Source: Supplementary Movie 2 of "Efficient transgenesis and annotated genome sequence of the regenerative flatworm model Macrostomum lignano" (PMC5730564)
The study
The authors inject DNA constructs into one-cell eggs of Macrostomum lignano, a small, transparent, free-living marine flatworm that can regenerate, aiming to make animals carrying fluorescent reporter genes. They also assemble and annotate its genome so that promoter regions can be chosen for such reporters.

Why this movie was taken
It accompanies the tests of reporters driven by promoters of selected genes. It shows a transgenic animal with GFP (green) under the upstream promoter region of the M. lignano homolog of MYH6, a myosin heavy chain gene chosen because its tissue specificity is known in other animals. Green marks where this promoter is, or has been, active. The line is probably NL9, the paper's MYH6 reporter line, but the movie description does not name it. Single panel, green fluorescence only; no bright-field view, second marker, printed clock or scale bar. Frame interval, magnification and the animal's age are not stated. No treatment or amputation is mentioned for this movie.

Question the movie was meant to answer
Where in the body of the living animal is the MYH6 promoter reporter expressed, and what does the labelled tissue look like?

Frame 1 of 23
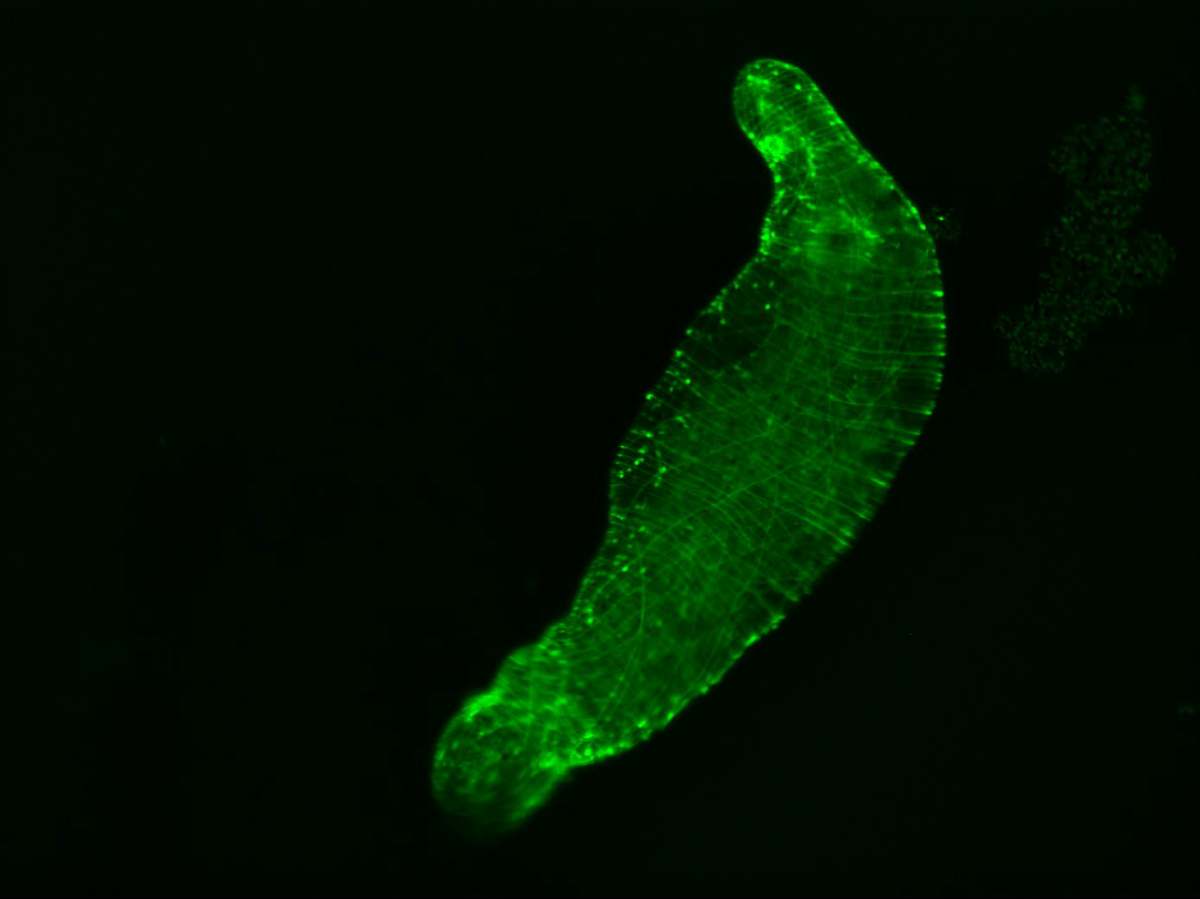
This is a living *Macrostomum lignano*, a small flatworm with no skeleton or fluid-filled body cavity, so its muscles bend, lengthen and shorten it by squeezing soft tissue of nearly constant volume. Known anatomy of the body wall includes circular, longitudinal and diagonal fibres beneath a ciliated epidermis; cilia drive gliding, while muscle steers and reshapes the body. The MYH6-homolog promoter should turn on GFP in cells that make this myosin heavy chain, and the movie asks which cells those are. GFP reports promoter activity, present or past, not the myosin itself or contraction.

The reporter is already on along the whole animal, in a muscle-like lattice: closely spaced fibres run across the trunk as circular muscle would, and thinner ones cross them obliquely or lengthwise. Bright points along the flanks are probably circular fibres seen nearly end-on where they wrap around the edge, though some may be muscle cell bodies. The narrower end is probably the head, with a labelled patch behind it that could be pharyngeal muscle; the broader, densely labelled opposite end fits the tail plate. The diffuse trunk glow may mix out-of-focus fibres with gut autofluorescence. The worm is curved, with a constriction ahead of the tail plate, suggesting uneven muscle shortening, but one frame cannot show active contraction.

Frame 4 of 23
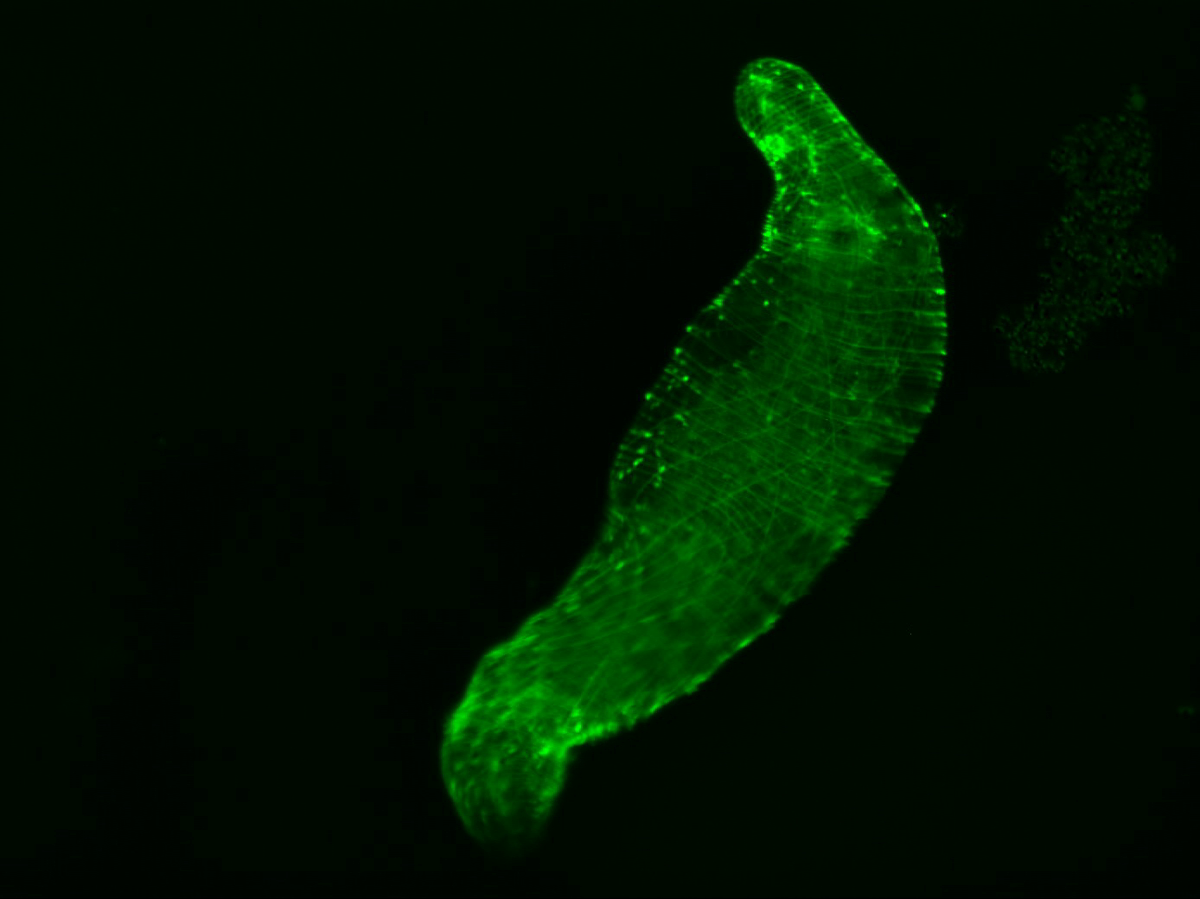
The worm is moving its rear body on its own while the front stays almost still, which supports the labelled lattice being working body-wall muscle. On the inner flank of the trunk's curve, the puckers where trunk meets tail plate are already easing in the first step and soon almost disappear, leaving only faint wrinkles. Over the same frames the notch on the opposite flank deepens and the tail plate swings toward it, giving the body a slight S-shape. Longitudinal and diagonal fibres probably shorten on the notched side as the other side relaxes and lengthens, pushing soft tissue into the stretched side.

The crosswise fibres of the rear trunk now look smeared along the body axis while those in front stay sharp, so this is motion during exposure, probably from fast lengthening or shortening, rather than lost muscle. Brighter reporter at the folds reflects crowded fibres, not new promoter activity. Behind the head, labelled fibres surround and radiate from a dark gap, probably muscle around the mouth and pharynx.

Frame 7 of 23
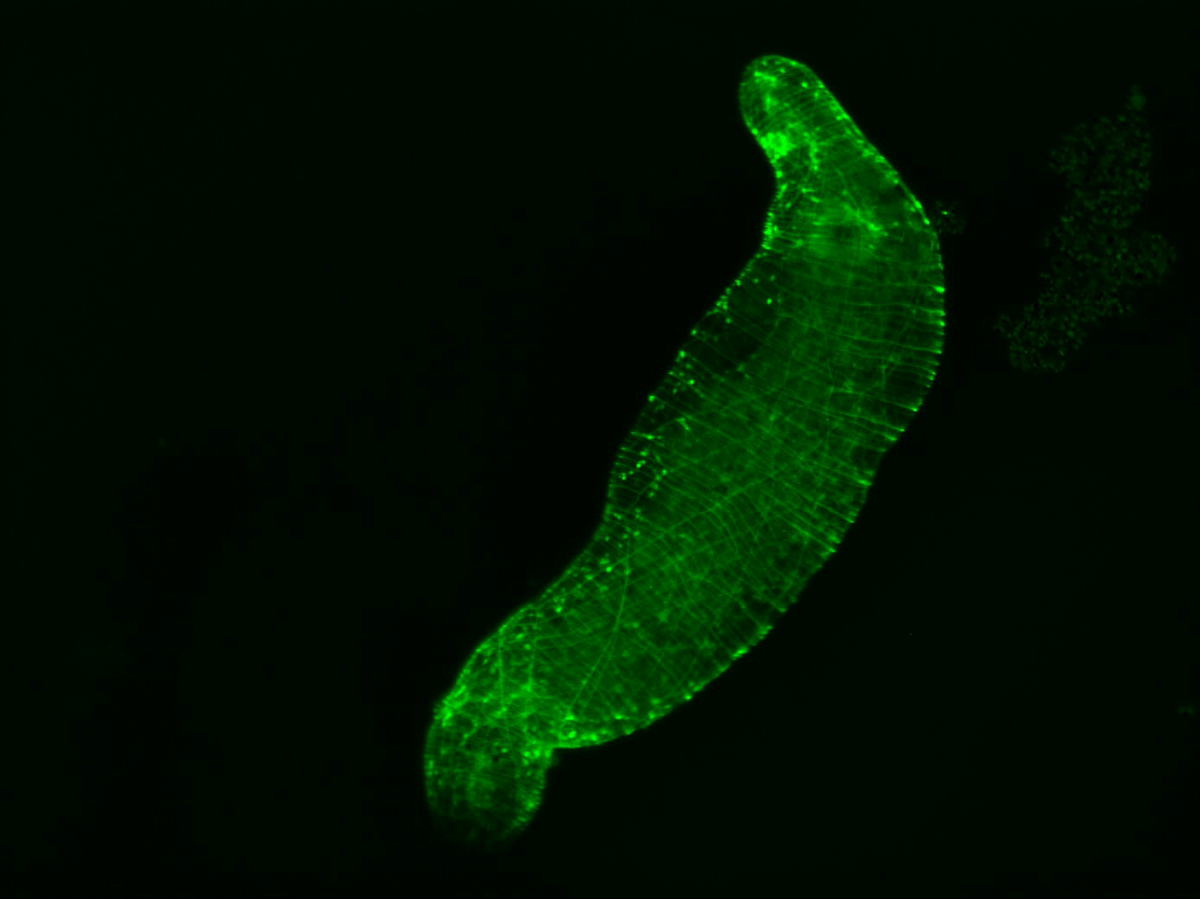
The tail plate keeps moving in short bouts while the head and front trunk stay put, so the worm is contracting its rear muscles locally rather than travelling. The plate rounds up, draws out into a blurred, tapering shape, then rounds again. Since soft tissue keeps nearly the same volume, this fits alternating dominance of lengthwise fibres, which shorten and broaden the plate, and crosswise fibres, which narrow and extend it, although tilting out of focus could add to the effect. The notch at the tail base never opens, probably because muscle on that side stays shortened.

The rear trunk's crosswise fibres are sharp again, confirming that their earlier smearing was motion. Long, thin labelled fibres now stand out, running obliquely across the rear trunk toward the notch and into the tail base. They are probably diagonal or longitudinal muscle that could help bend this joint. They reappear in matching places, so the reporter marks a stable muscle network that deforms with the body, with no sign of new promoter activity.

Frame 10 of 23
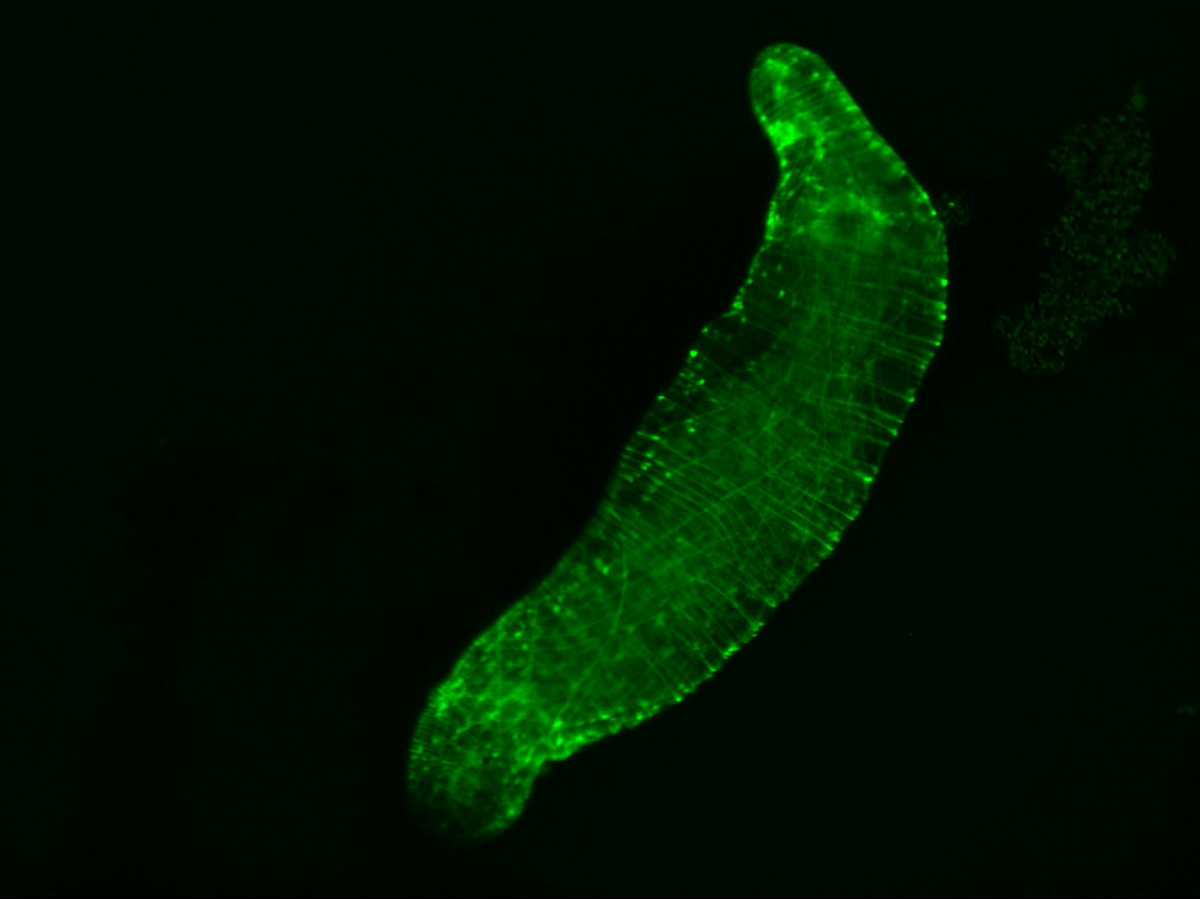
The worm is now straightening and slightly lengthening its whole body, so the activity has spread forward from the tail into the trunk. Little changes at first. Then the head edges forward, the tail plate swings back toward the trunk axis, and the flanks lose their broad bulges as the middle of the trunk becomes slimmer. Circular fibres probably squeeze this region while lengthwise fibres relax, pushing the nearly constant volume of tissue toward both ends.

The notch at the tail base widens into a shallow angle, so the muscle on that side was probably holding a temporary contraction that now eases. A small step also forms on the inner flank behind the mouth region, probably where the body wall buckles as fibres there shorten locally.

Fine lengthwise fibres become clearer behind the mouth and pharynx, crossing the circular ones. A slight focus shift could reveal this layer, so it need not mean new reporter expression.

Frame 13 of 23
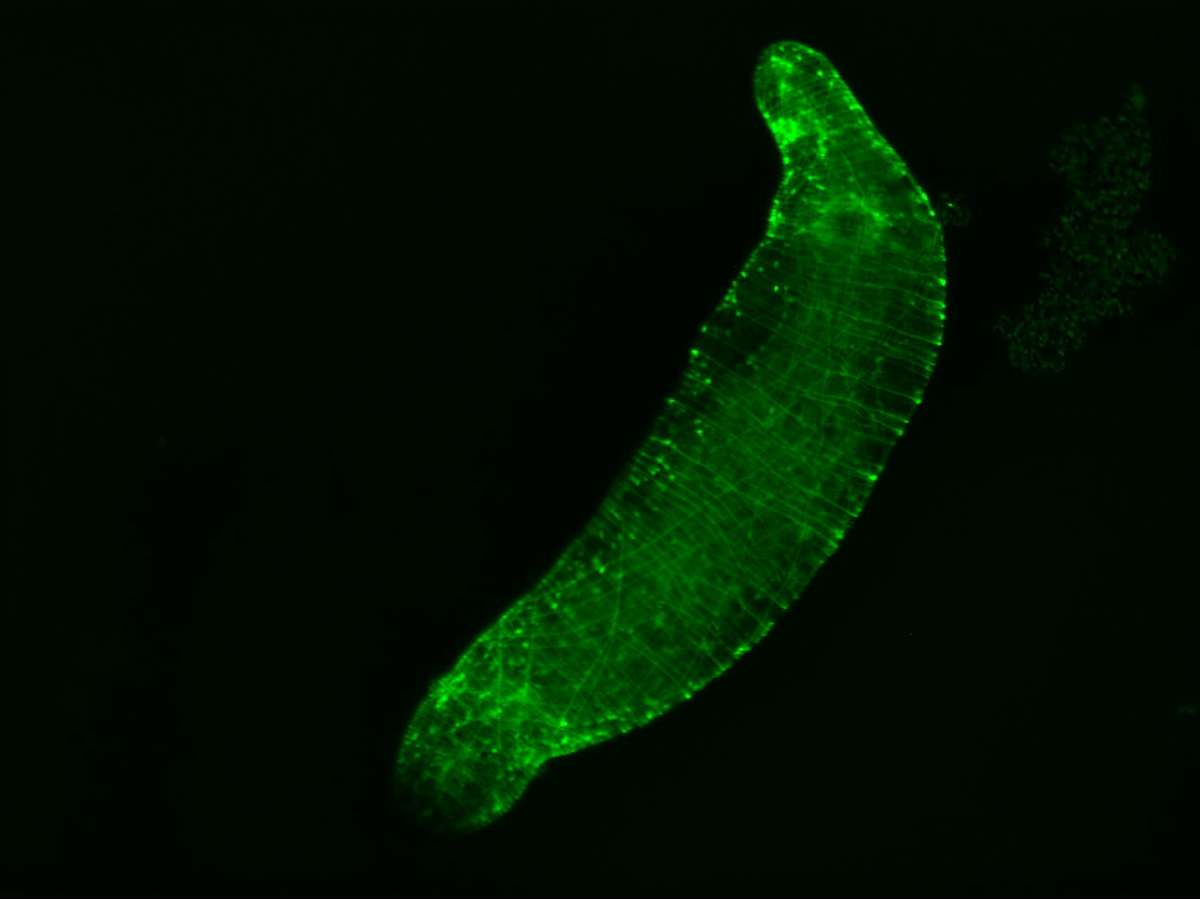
The worm is settling into a smoother posture, its rear muscles easing the tail bend a little further while the head and the mouth region barely move. The tail plate drifts slightly outward in small steps, toward line with the trunk, and the notch at its base rounds off, though it is still clearly there. This fits slow, partial relaxation of the lengthwise and diagonal fibres on that side, perhaps helped by shortening on the opposite flank. Unlike the previous interval, the body does not gain length, so this is slight unbending rather than further elongation.

The small step behind the mouth smooths away, which supports a brief buckle of the body wall rather than a permanent shape. The inner flank of the rear trunk dips slightly along the way, then evens out, probably from small local contractions.

With less motion, labelled fibres in the tail plate resolve as an irregular mesh, unlike the trunk's orderly rings. It may combine body-wall muscle with muscle around the reproductive organs known to lie there, where the stylet and seminal vesicles have their own muscle cells (PMC2717932), but GFP alone cannot separate them.

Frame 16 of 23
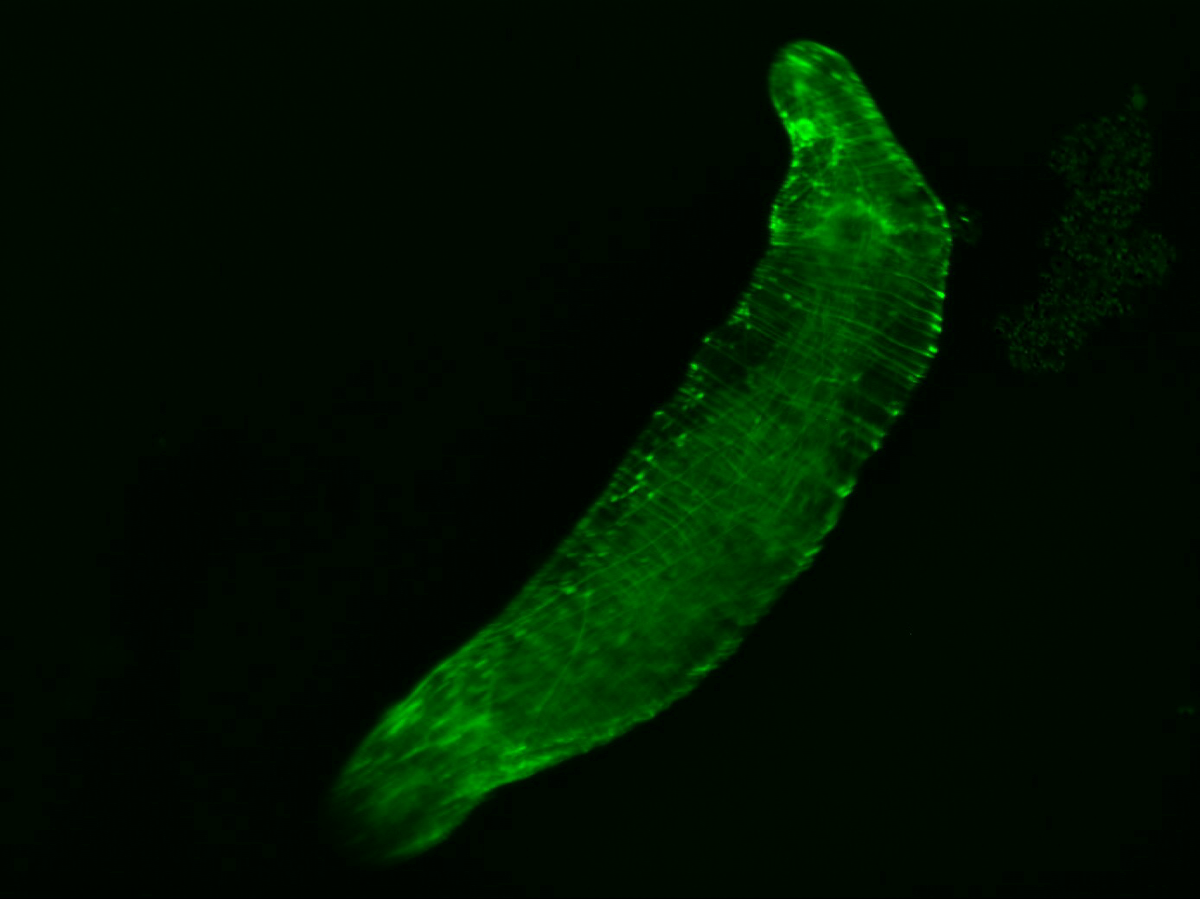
The worm pauses, then resumes lengthening, and this time the push goes mainly rearward. At first little moves except the inner flank, where the step behind the mouth reappears at its earlier site, so the wall there probably has a preferred place to fold. The tail plate then edges back while shallow dips form along the same flank, probably where circular fibres tighten locally. In the last step the tail plate shoots backward into a tapered shape and the trunk slims by about a tenth; the rear dips even out, but the step behind the mouth remains. The head shifts only slightly and the mouth region nearly holds its place.

Labelled fibres in the tail plate are streaked along the body axis by motion during exposure, while the rings just behind the mouth stay sharp. Speed therefore rises toward the tail, as expected if the trunk stretches rather than slides whole. Circular muscle is probably squeezing tissue backward as lengthwise fibres give way.

*Macrostomum* is known to attach by adhesive glands in its tail plate (PMC2717932), so the plate is probably not firmly attached now. The loss of its mesh-like detail reflects this motion; the reporter still marks the same trunk fibres.

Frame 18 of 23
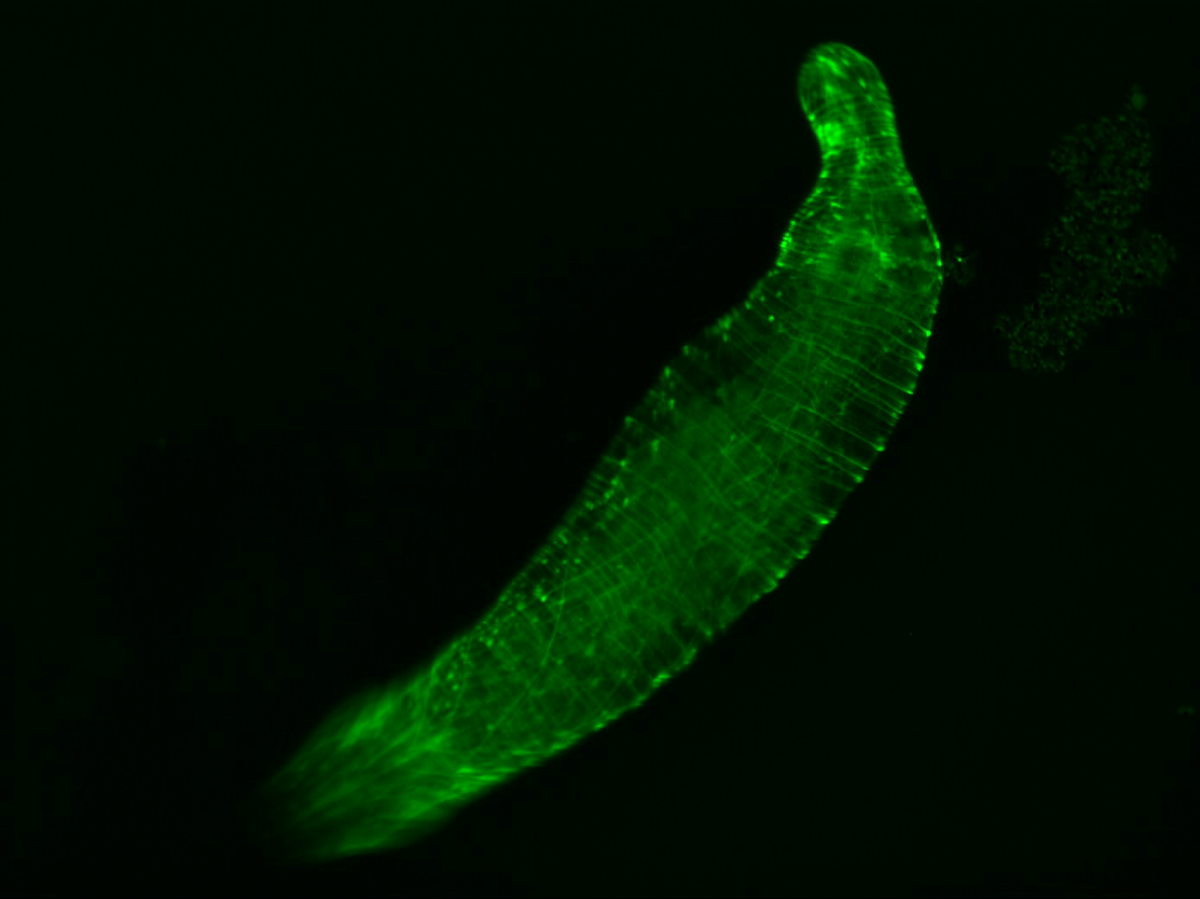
The worm reaches its greatest length and then begins to pull its trunk together. First the tail plate moves further back and the head edges forward, while trunk rings disappear into lengthwise streaks, so most of the trunk is moving fast. Then the rings return sharply, and the mouth region and front trunk are carried rearward toward a tail that hardly moves. The trunk shortens by about 4% and widens in its front half, so its lengthwise fibres have probably started to contract.

The neck responds differently: it keeps stretching and thinning, ending about a tenth longer than at the start of this interval. The head stays forward as the mouth is drawn back, so trunk shortening probably tugs the neck out, perhaps helped by circular fibres, whose labelled rings cross it closely. The head also tilts toward the outer flank, suggesting uneven lengthwise tension.

The tail plate ends as a blurred fan with little net advance, either a last thrust or the start of recoil. Its old notch has almost gone, further evidence that it was a contraction. The inner flank bulges beside the mouth during the fastest movement, then flattens. The same reporter-positive network persists throughout, as expected of working body-wall muscle.

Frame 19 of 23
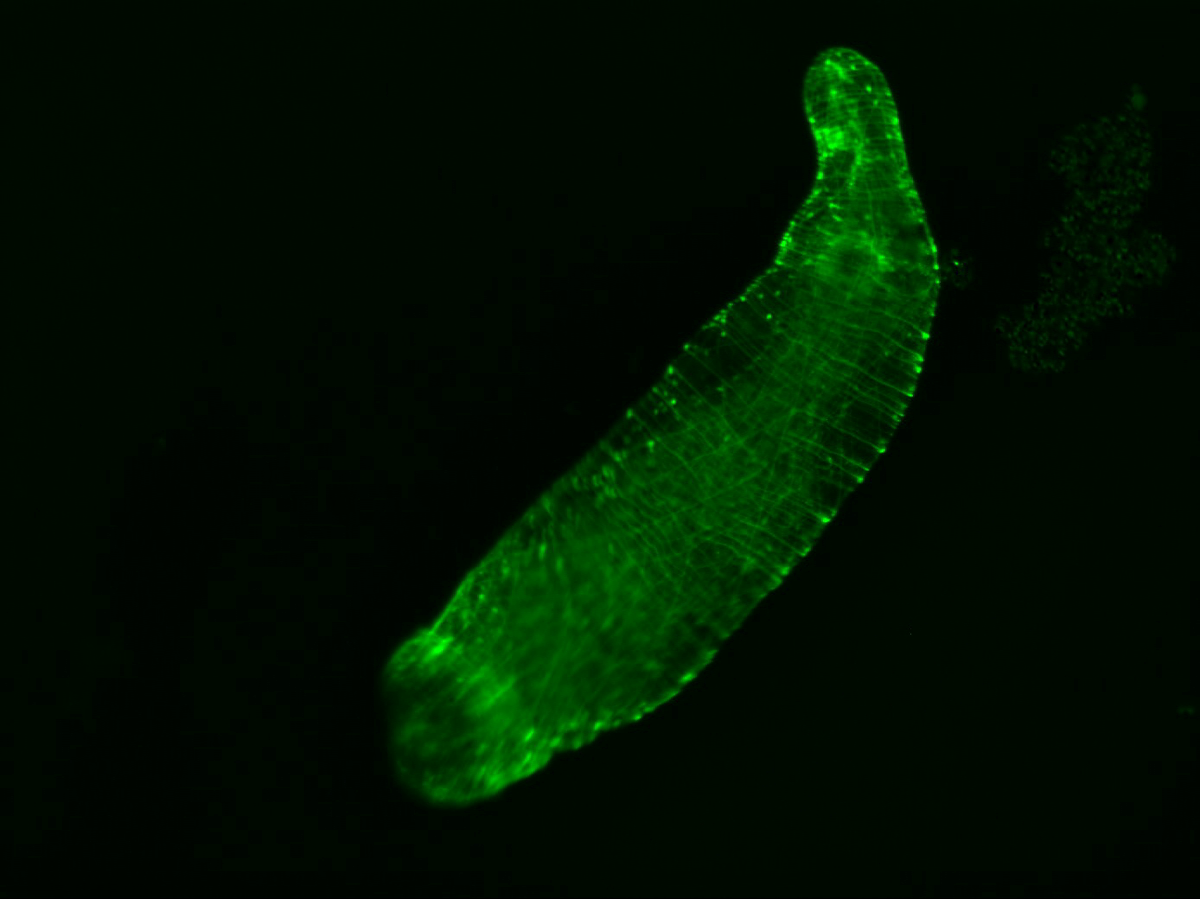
The worm now snaps its rear end forward, so shortening that began gently in the front of the trunk becomes a strong retraction led by the tail. Lengthwise fibres in the rear trunk and tail plate probably contract together while circular fibres yield: in one frame step the distance from mouth to tail falls by about a seventh, back to its value at the start of the movie, as the rear trunk broadens by about a quarter and the tapered plate becomes blunt and rounded. This favours a start of recoil for the tail's fan-like blur in the last frame, although that frame alone cannot exclude a final thrust.

The head, the mouth region and the front half of the trunk barely shift and the neck stays slim, so the shortening is local to the rear, with the front acting as the fixed end. The outer flank near the tail base becomes finely scalloped and a shoulder forms on the inner flank, probably where the body wall puckers over shortened muscle. Rings crowd together in the mid-to-rear trunk, but blur further back. The plate's bright margins and dim centre probably reflect crowded fibres and tilt, not altered promoter activity.

